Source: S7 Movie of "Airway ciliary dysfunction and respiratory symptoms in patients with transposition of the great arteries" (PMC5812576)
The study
The authors recruited patients with transposition of the great arteries (TGA) but no visceral organ laterality defects. They scraped epithelium from the inferior nasal turbinate, filmed the cilia by video-microscopy, and had a blinded panel score ciliary motion. They also measured nasal nitric oxide, recorded respiratory symptoms and sequenced exomes.

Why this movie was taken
Ciliary motion in a fresh scrape can be altered by secondary causes, so some samples were cultured to regrow cilia (reciliation) and filmed again. This movie pairs the two recordings from one TGA patient (7273). Top panel, A: nasal epithelium from the initial scrape. Bottom panel, B: epithelium from the same patient after reciliation in culture. The images are greyscale, with no fluorescent marker described. Each panel has a white scale bar, but its length is not stated in the text available; frame rate and real duration are not given either.

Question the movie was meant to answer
How do the cilia move in the initial scrape, and is their motion the same or different after reciliation?

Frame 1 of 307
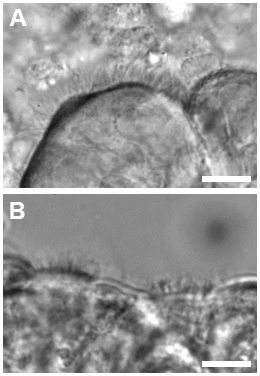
Multiciliated cells of the nasal lining carry dense tufts of motile cilia on their apical surface, each built on a 9+2 microtubule axoneme. Dynein arms, powered by ATP, slide neighbouring doublets, and the central pair, radial spokes and nexin-dynein links turn that sliding into a bend. In healthy airway, each cilium makes a stiff forward stroke and a curled recovery stroke, coordinated with its neighbours to move mucus. The comparison here asks whether this patient's beat is abnormal, and whether any abnormality persists in cilia regrown away from the inflamed or infected nose. Persistence would favour an intrinsic cause; recovery would favour a secondary one.

In the fresh scrape, a domed piece of epithelium bears a nearly continuous fringe of long, mostly upright cilia, surrounded by granular material that is probably shed cells and mucus. The cultured epithelium faces clear medium and has rebuilt cilia in patches: two tufts, looking shorter and sparser, are separated by smooth apical membrane that probably belongs to non-ciliated cells. Both samples can therefore make cilia, which argues against a complete failure of ciliogenesis. A single frame cannot show whether the cilia are beating, how fast, or with what waveform.

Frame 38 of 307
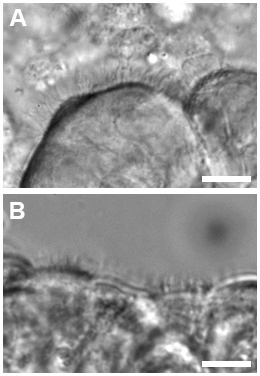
Cilia are motile in both samples, so at least some of their dynein arms are generating force. In the fresh scrape, cilia over the crest of the dome shift between leaning and standing more upright while the cell surface beneath stays still, so this is not tissue drift. The change in angle looks modest, with no clear sweep down toward the membrane. The bright body at the tips shifts slightly but is not carried away. That could mean weak or poorly coordinated strokes, or simply debris held in mucus.

After reciliation, cilia in the tuft farther along the epithelium alternate between bent, low postures and taller, straighter ones, and neighbours often differ in angle. The other tuft changes less obviously. Regrown axonemes can therefore bend, which argues against complete immotility in either sample. Subtler defects, such as a reduced stroke or faulty central-pair or radial-spoke control, remain possible. Without a time scale, beat frequency cannot be judged.

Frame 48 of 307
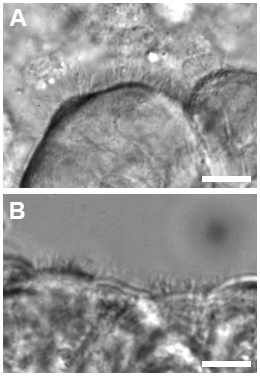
The regrown cilia are bending under their own power while the cultured sheet beneath them rocks. In the tuft farther along the cultured epithelium, shafts lean toward the smooth membrane between the tufts, and those nearest it end low, some with curved tips. The whole epithelium shifts over these frames by about a tenth of a cilium's height, but the shafts still change shape once that shift is allowed for, so they are bending actively. Beating cilia may be rocking a loosely held sheet, or the preparation itself may be moving. The shafts do not move as one front, and no full power-and-recovery cycle is clear yet. The other tuft also rearranges, with some shafts bunching together, so it is motile too.

In the fresh scrape, where the tissue is still, cilia on the shoulder beside the cleft tilt slightly toward the crest, but most of the fringe stays fairly upright and the bright body barely moves. This small motion could mean weak doublet sliding or poor control of bending. A slow phase of a larger stroke, mucus load, or a beat plane tilted toward the viewer would look similar, so this is not yet evidence of an intrinsic defect.

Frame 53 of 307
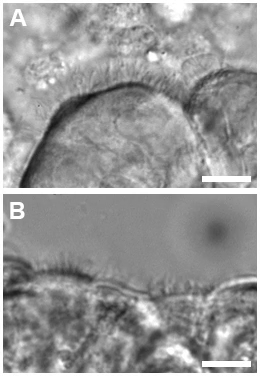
The regrown cilia are reversing their bend, which fits real oscillation rather than a one-way drift. In the tuft farther along the cultured epithelium, shafts first lean and curl low toward the smooth membrane, then several at that edge rise and look longer and straighter, while others stay short or bent. In the other tuft, shafts that were bunched separate into a more even, upright row. Reversal normally requires dynein activity to switch between opposite sides of the axoneme, so that switching probably works here at least in part, although elastic recoil could contribute. Neighbours remain out of step, and no shared wave crosses either tuft.

In the fresh scrape, cilia along the crest become more distinct and fan slightly, again without a wide sweep. The bright body at their tips shifts and changes outline but stays put, so they may nudge the material around them without clearing it. Mucus load or an oblique beat plane could also explain this.

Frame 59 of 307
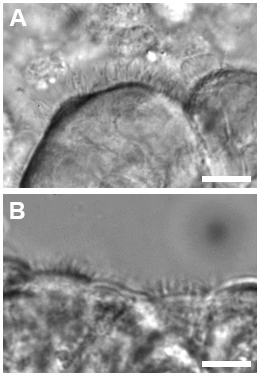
The regrown cilia are still bending back and forth, and shafts within one tuft now come partly into register. In the tuft farther along the cultured epithelium, unevenly bent shafts straighten gradually into a comb-like row. The sheet slides sideways at the same time by about a tenth of a cilium's height, but the straightening is a change of shape that this slide cannot produce. This qualifies the earlier view that neighbours stay out of step: some local alignment occurs, probably through shared fluid drag and similarly oriented basal bodies. Meanwhile the other tuft loses its upright row and its shafts lean toward the smooth membrane, so the two ciliated patches are in different postures, perhaps because the gap between them weakens their coupling.

In the fresh scrape, cilia along the crest separate and stand out more clearly, with only small changes in angle, and the bright body at their tips hardly moves. Neither sample yet shows a distinct fast stroke followed by a slower return. Restricted bending could explain this in the scrape, but playback speed is unknown and this may be only part of a cycle.

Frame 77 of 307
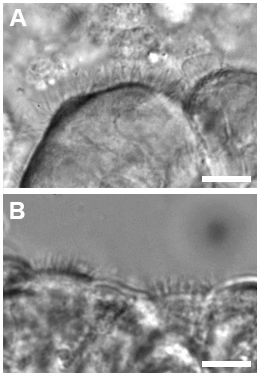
The regrown cilia go through a full bend-and-recover cycle, which strengthens the case for repeated oscillation driven by dynein switching rather than passive recoil alone. In the tuft farther along the cultured epithelium, the upright row breaks up as shafts beside the smooth membrane fold over toward it around frames 63 to 66, while some in the middle stay tall. The folded shafts lift, reach out low and fairly straight over the smooth membrane around frames 73 to 76, and finish as separate cilia tilted toward it. This fold comes about 15 frames after the one near frame 50, a first hint of rhythm. Bending is staggered within the tuft, so the alignment seen earlier was temporary. The cultured sheet also rocks, but more slowly than these changes. The other tuft regains an evenly spaced, upright row.

In the fresh scrape, cilia along the crest change angle only slightly, those beside the cleft lean a little farther toward it, and those on the opposite shoulder swing a little down the flank. The bright body moves a little toward the cleft but stays near their tips, consistent with nudging rather than clearance. The arc in the scrape still looks small, whereas the regrown shafts at this edge pass from folded to nearly flat to upright. The beat plane and unknown playback speed limit the comparison.

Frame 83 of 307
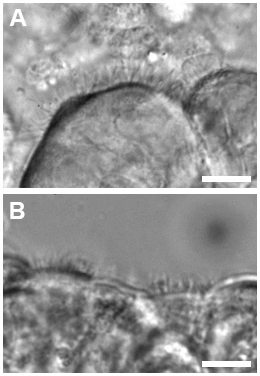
The regrown cilia repeat the bend seen earlier, making one-off drift less likely and rhythmic dynein switching more so. In the tuft farther along the cultured epithelium, separate, fairly straight shafts beside the smooth membrane fold down toward it over about three frames. They stay arched and crowded for a couple more, then begin to lift and separate by the end. Folds near frames 50, 65 and now 81 are about 15 to 16 frames apart, so this edge seems to beat at a fairly steady pace. Shafts deeper in the tuft stay more upright, so the bend is again strongest at the same edge. This may reflect freer movement there or differing basal-body orientation. The other tuft loses its crisp, even row as its shafts tilt and overlap, so both patches are active.

In the fresh scrape, cilia nearest the cleft swing slightly back toward the crest, while those on the crest and the opposite shoulder shift a little the other way, down the far side. The bright body stays near their tips. Movement is still small and not clearly propulsive, whether from weak strokes or mucus load.

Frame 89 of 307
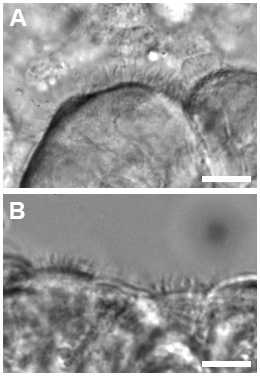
The regrown cilia complete the return half of the bend, so the same edge of this tuft has now folded down and come back up, as sustained dynein-driven oscillation predicts. In the tuft farther along the cultured epithelium, arched, crowded shafts lift and separate over about three frames and stand as distinct, nearly straight cilia for roughly two more. Those at the edge then begin to lean out toward the smooth membrane, staying fairly straight. The shafts unfold with curved tips but lean outward nearly straight, so the two phases may differ in shape as well as direction, which healthy strokes also do. The other tuft also regains a more even row.

In the fresh scrape, cilia between the crest and the cleft become more distinct and swing modestly toward the cleft, while those right beside it scarcely move. The bright body stays near their tips, so these cilia oscillate without visibly clearing it, perhaps because their arc is small or mucus holds it.

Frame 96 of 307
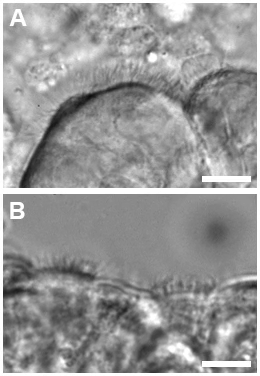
The regrown cilia pass through a straight phase and then a folded one, so their beat has more shape than simple rocking. In the tuft farther along the cultured epithelium, shafts at the edge lean out low and fairly straight over the smooth membrane around frames 89 to 91 and rise again by about 93. In the last two frames they fold into an arch, with tips hooked back down toward the smooth membrane. Shafts in the middle remain more upright, and the far edge fills with bent shafts. The fold returns about 15 frames after the one at frame 81, so the pace holds. In healthy cilia a straight effective stroke alternates with a curled recovery stroke. These two postures could be that pair, although overlapping shafts hide which direction does the work. The other tuft loses its even row as shafts lean and overlap.

In the fresh scrape, cilia nearest the cleft swing toward it together, crest cilia tilt modestly the same way, and the bright body dips slightly and stays near their tips. Local pushing without clearance still fits.

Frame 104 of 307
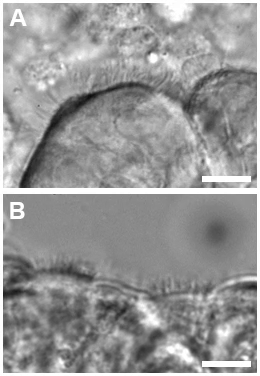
The regrown cilia release their fold, so the hooks were a reversible phase of the beat rather than a fixed deformity. In the tuft farther along the cultured epithelium, the arch at the edge is deepest around frames 97 to 99, about 16 frames after the one at frame 81, then uncurls over about three frames. Shafts in the middle and toward the smooth membrane then stand separate and fairly straight, while those at the far edge stay short and crowded. Dynein switching or elastic recoil of the axoneme could both straighten the shafts. No bend is seen travelling from base to tip, but overlapping cilia could hide one. The other tuft changes only slightly.

In the fresh scrape, cilia on the shoulder beside the cleft lean farther over toward it in parallel, standing out as long slanted shafts by about frames 100 to 104. This is one of their larger shared swings, so neighbours there are locally coordinated. Cilia on the crest become more distinct with small angle changes, and the bright body hardly moves, so there is still no visible clearance.

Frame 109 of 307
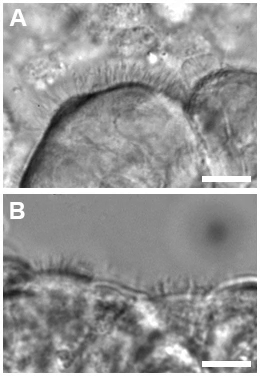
The regrown cilia start another bend, and neighbours on the same surface enter it unequally, as expected if each axoneme switches its dyneins with little entrainment by the others. In the tuft farther along the cultured epithelium, the separate, fairly straight row holds for about two frames. Shafts nearest the smooth membrane then tilt and bunch with curved tips, while one or two in the middle stay tall and those at the far edge remain low. In the other tuft, crowded shafts separate and rise. The rounded feature at its edge beside the smooth membrane keeps its place, as it has since the start, and is as wide as the nearby cilia are tall. It may be a small bleb, attached debris, or cilia curled together. The two patches are again out of phase, probably because the bare gap weakens fluid coupling.

In the fresh scrape, cilia between the crest and the cleft swing from leaning toward the cleft to leaning back toward the crest, and the fringe becomes more distinct. Neighbours there move together, so some local coordination survives, yet the bright body barely shifts. The arc still looks limited, although an oblique beat plane could hide part of it.

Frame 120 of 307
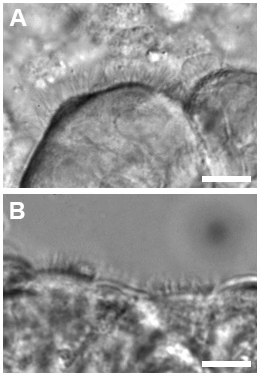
The regrown cilia finish the bend begun at frame 109 and recover from it, this time in a staggered order. In the tuft farther along the cultured epithelium, edge shafts are folded low by about frames 113 to 114, again about 16 frames after the previous fold. A few beside the smooth membrane become distinct around frame 116, and separation then extends toward the middle, ending in a comb-like row by frame 120 while the far edge stays low. This progression could be a weak, short-range metachronal wave, which would qualify my earlier view that neighbours entrain each other little; a built-in phase difference between cilia would look the same. The rounded feature at the edge of the other tuft persists unchanged in place.

In the fresh scrape, cilia on the crest and toward the cleft keep swinging together, slowly, away from the cleft, extending the return that began around frame 104. The swing is shared by many neighbours but its reach is small beside their length, so coordination survives locally without a wide stroke. The bright body flattens and shifts slightly but is not carried off, so there is still no visible clearance.

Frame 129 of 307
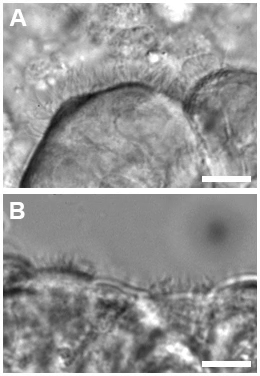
The regrown cilia carry the recovery through to the far edge and then fold again beside the smooth membrane. In the tuft farther along the cultured epithelium, shafts tilt and overlap around frame 123, then separate by about frame 126. The far-edge cilia, low until now, stand taller and more distinct by frame 129, just as those beside the smooth membrane fold into low hooks, about 15 frames after their last fold. Opposite edges have thus swapped postures, which fits cilia oscillating with a phase offset across the tuft. A weak metachronal wave or independent rhythms could both produce this.

In the other tuft, the rounded feature at the edge stays in place while bright points inside it shift. This suggests moving cilia overlapping a fixed body, or a curled group of cilia that keeps moving, and does not show cilia becoming stuck or being released.

In the fresh scrape, cilia toward the cleft and on the opposite shoulder become more distinct with modest angle changes. The bright body rounds up but stays near their tips, still without visible clearance.

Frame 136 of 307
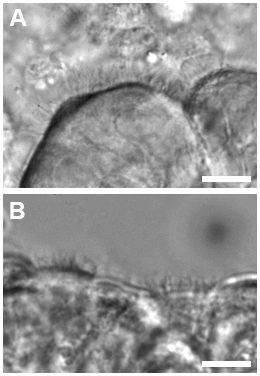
The regrown cilia release another bend, and for a few frames most of the tuft farther along the cultured epithelium shares one posture. Shafts beside the smooth membrane stay folded and crowded through about frame 131, while those in the middle remain fairly upright. The hooks are largely straight by frame 133, and the comb-like row then persists, with the shafts nearest the smooth membrane leaning out low over it by frame 136. Far-edge cilia have dropped low again. Straightening over about two frames followed by a longer upright phase could reflect elastic recoil or dynein switching, but does not establish an effective stroke. In the other tuft, the rounded feature at the edge is unchanged.

In the fresh scrape, crest cilia change angle modestly, and the bright body shifts slightly away from the cleft without being cleared.

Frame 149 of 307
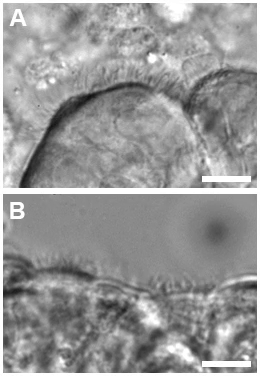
The regrown cilia go through another bend, and its two halves look unequal. In the tuft farther along the cultured epithelium, shafts beside the smooth membrane stand tall around frame 138, then fold progressively and lie arched and low by about frame 147. By frame 149 they have lifted and separated, though some tips are still hooked, while far-edge cilia stay low. The slow fold and quick release could reflect a curled recovery phase ended by dynein switching, or elastic recoil after dyneins switch off. Folds near frames 81, 97, 114, 129 and now 146 come about 16 frames apart, so this edge beats at a steady pace.

In the other tuft, the rounded feature at the edge is fainter while the sheet rocks but remains in place, so it gives no evidence about stiff or adherent cilia.

In the fresh scrape, crest cilia become more distinct with little change in angle, and the bright body stays put, so clearance is still not visible.

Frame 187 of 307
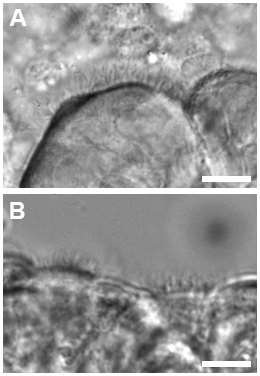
The regrown cilia keep beating without obvious decline, so ATP supply and dynein activity appear sustained over this stretch. In the tuft farther along the cultured epithelium, shafts stand separate around frame 155 and are shorter and crowded by 162. At 168 those beside the smooth membrane are still low while the middle and far-edge shafts stand taller, another sign of a phase offset within the patch. Edge shafts lean out around 172, rise by 175, fold with hooked tips from about 177 to 181 and are mostly upright again by 187. The folds near 163 and 179 keep the pace of about 16 frames. The rounded feature in the other tuft persists while neighbouring shafts change posture.

In the fresh scrape, cilia beside the cleft lean over toward it together until about frame 165, then swing back toward the crest by the late 170s, one of their largest shared swings. Their dyneins can therefore drive a coordinated reversal, yet much of the fringe elsewhere changes angle only a little and the bright body remains at the tips. Weak or ineffective strokes are plausible there, although adherent mucus could still hold the body in place.

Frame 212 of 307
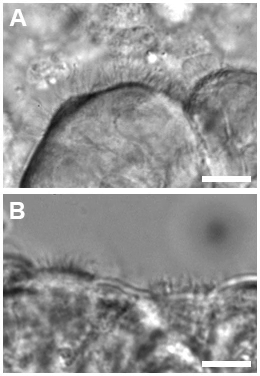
The regrown cilia now show a clear repeating beat, as expected if dynein switching is paced by the axoneme itself. In the tuft farther along the cultured epithelium, shafts are fairly upright at frame 187 and those at the edge beside the smooth membrane are folded low by about 195, while those in the middle stay taller. They lift with hooked tips by 199, are upright again by 204 and fold once more at about 211. The folds are again 16 frames apart. Individual details differ from one cycle to the next, so this is live repetition and not repeated footage. The rhythm generator therefore seems sound at this edge, and the shafts there pass from an arch to upright and low outward postures. A steady rhythm does not by itself establish a normal stroke, because neighbours deeper in the patch keep different phases.

In the fresh scrape, granular material above the shoulder away from the cleft drifts a short way toward the crest, and the bright body stays near the tips. The cilia probably stir this material without carrying it away, though mucus could tether it.

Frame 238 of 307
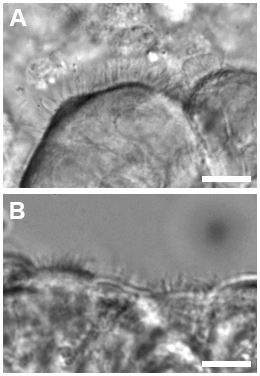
The regrown cilia keep the same paced beat for another cycle. In the tuft farther along the cultured epithelium, shafts beside the smooth membrane are folded and crowded at frame 212, still curved at 216, separate and more upright by 221, and folded again around 227 to 229. That is about 16 frames after the fold at 211, and by 234 they are unfolding once more. The fold is less sharp this time, so the cilia making it are probably less in step with one another. Because the pace holds while the detail varies, each axoneme seems to keep its own repeating bend with only loose coupling to its neighbours.

In the fresh scrape, cilia on the crest and the shoulder away from the cleft become more distinct, and those between the crest and the cleft swing modestly back toward the crest. Granular material rocks slightly and the bright body stays near their tips, so stirring without visible clearance still fits, whether from weak strokes or tethering mucus.

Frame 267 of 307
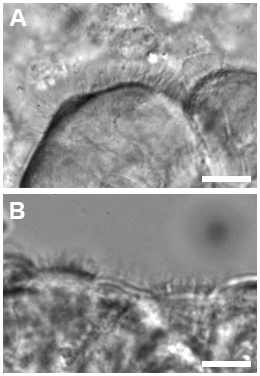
The regrown cilia keep bending and recovering, but neighbours drift in and out of step, so any shared pacing is loose. In the tuft farther along the cultured epithelium, edge shafts fold over the smooth membrane by about frame 242, on the established pace. They then pass through mixed upright and crowded postures with only a weak fold near 255, and by 267 many are short with curved tips while the far edge is low. The blurring of the fold more probably reflects edge cilia falling out of phase with each other than dyneins failing, since the shafts keep moving. In the other tuft, the rounded feature at the edge beside the smooth membrane is still in place.

In the fresh scrape, crest cilia become less distinct, while those toward the cleft line up at a common slant, so local coordination persists. The bright body stays near their tips, showing no visible clearance, whether through a restricted stroke or mucus tethering.

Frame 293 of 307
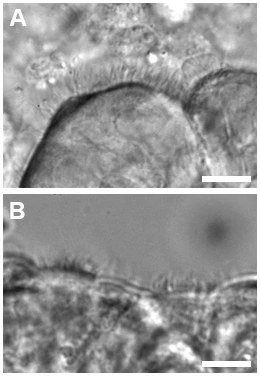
The regrown cilia go on bending and recovering, with the edge beside the smooth membrane again out of phase with the rest of its patch. In the tuft farther along the cultured epithelium, the fold near frame 272 is weak and mixed. By 289 edge shafts lie clearly folded over the smooth membrane while middle shafts stand taller, and by 293 they have risen into arches with curved tips. That sharp fold comes 16 to 17 frames after the weak one, so the pace of about 16 frames has survived the stretch in which neighbours fell out of step. The other tuft's rounded feature remains at its edge.

In the fresh scrape, cilia on the crest and the shoulder away from the cleft become distinct, upright shafts, while the bright body stays near their tips. The scrape's small, irregular motion therefore contrasts with the rhythmic folding of the regrown edge. What the two share is incomplete coordination between neighbours. Culture effects, beat plane and uncalibrated playback leave the cause of either open.

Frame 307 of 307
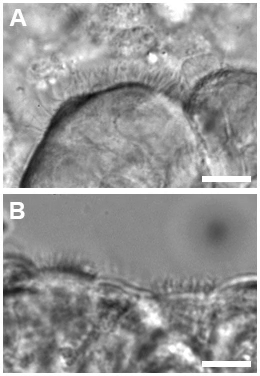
The regrown cilia end the clip still cycling, and their last recovery brings most of one patch into a shared posture. In the tuft farther along the cultured epithelium, only a few shafts near the smooth membrane stand out at frame 295. Edge shafts then fold with crowded, curved tips around 302 to 305, about 15 frames after the fold at 289, and by 307 the tuft straightens into a comb-like row reaching toward the far edge. Dynein switching, perhaps helped by elastic recoil, therefore still reverses the bend, and alignment remains brief. The shafts of the other tuft also become more even.

In the fresh scrape, cilia between the crest and the cleft line up at a common slant, and long cilia down the opposite flank become distinct, while the bright body stays near their tips.

Cilia are thus motile before and after reciliation, but not in the same way: small, irregular swings in the scrape, and a paced, deeper bend after regrowth, at least at one edge. Imperfect coordination is common to both and could have an intrinsic part. The small arc in the scrape may owe more to mucus or tissue damage, because the regrown edge does not share it. Beat plane, sparse regrowth, culture and unknown playback speed keep this tentative.

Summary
Multiciliated nasal cells move mucus with axonemes in which dynein slides neighbouring doublets and the central pair, spokes and links turn sliding into a coordinated bend. Cilia moved in both samples throughout.

In the fresh scrape, the tissue was still and a dense, mostly upright fringe swung slowly through small arcs without a regular shared rhythm. Groups sometimes swung together, as beside the cleft (100–104, 155–178) and on the crest (104–120), so some local coordination survives. A bright body shifted slightly near the tips but was not cleared.

After reciliation, two patches beat while the whole sheet rocked more slowly. At one edge, shafts leaned out low and straight, rose, then folded into an arch (89–99, 172–181). The fold returned about every 16 frames from frame 50 to the end, though blurred near 255 and 272. Neighbours were often out of phase (109, 129). A rounded feature beside the other tuft persisted throughout; it may be a bleb, attached debris or curled cilia.

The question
The movie answers this partly. Motion differs between the samples. Initial-scrape cilia make small, irregular swings, over about a quarter of their length. By the same estimate, which tends to run low, the path is about half their length in the scrape from patient 7129, whose motion was scored normal, and about a third in patient 7235 with incomplete strokes. Regrown cilia at one edge bend more deeply and keep a steady pace, but most of the patch is poorly synchronised, whereas the healthy control and both samples from 7129 repeat clearly as a group. Complete immotility is excluded in both samples.

Poor coordination thus appears before and after culture, which fits an intrinsic component without proving one. The small arc is not shared by the best-seen regrown edge, so mucus or sampling damage may explain it. In other work, dyskinesia fell after culture in people without primary ciliary dyskinesia but did not vanish, while all primary dyskinesia samples stayed abnormal [PMC3934921]. Healthy children also show dyskinetic areas on about a fifth of ciliated edges [PMC7545929]. Without frame rate I cannot judge beat frequency or say which sample beats faster, and an oblique beat plane, sparse regrowth and one field per condition limit the comparison.

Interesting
1. One regrown edge keeps a rhythm of about 16 frames and passes through straight and folded postures, which may be effective and recovery strokes. Confidence is high for the rhythm, low for naming the strokes. Calibrated high-speed tracing of single cilia, with dynein and radial-spoke immunostaining, could test it.

2. Regrown cilia differ in phase within a patch, with opposite edges swapping postures (120–129). A weak metachronal wave or independent rhythms would explain this. Confidence is moderate for the phase differences, low for a wave. Phase maps, flow-tracking beads and basal-foot staining to map orientation would help separate them.

3. The bright body in the scrape stays within about a tenth of a cilium's length of its place, suggesting stirring without local clearance. Mucus tethering is as plausible as weak strokes. Confidence is high for retention, low for cause. Gentle washing or mucolytic treatment, followed by bead-transport measurements against healthy controls, would distinguish them.

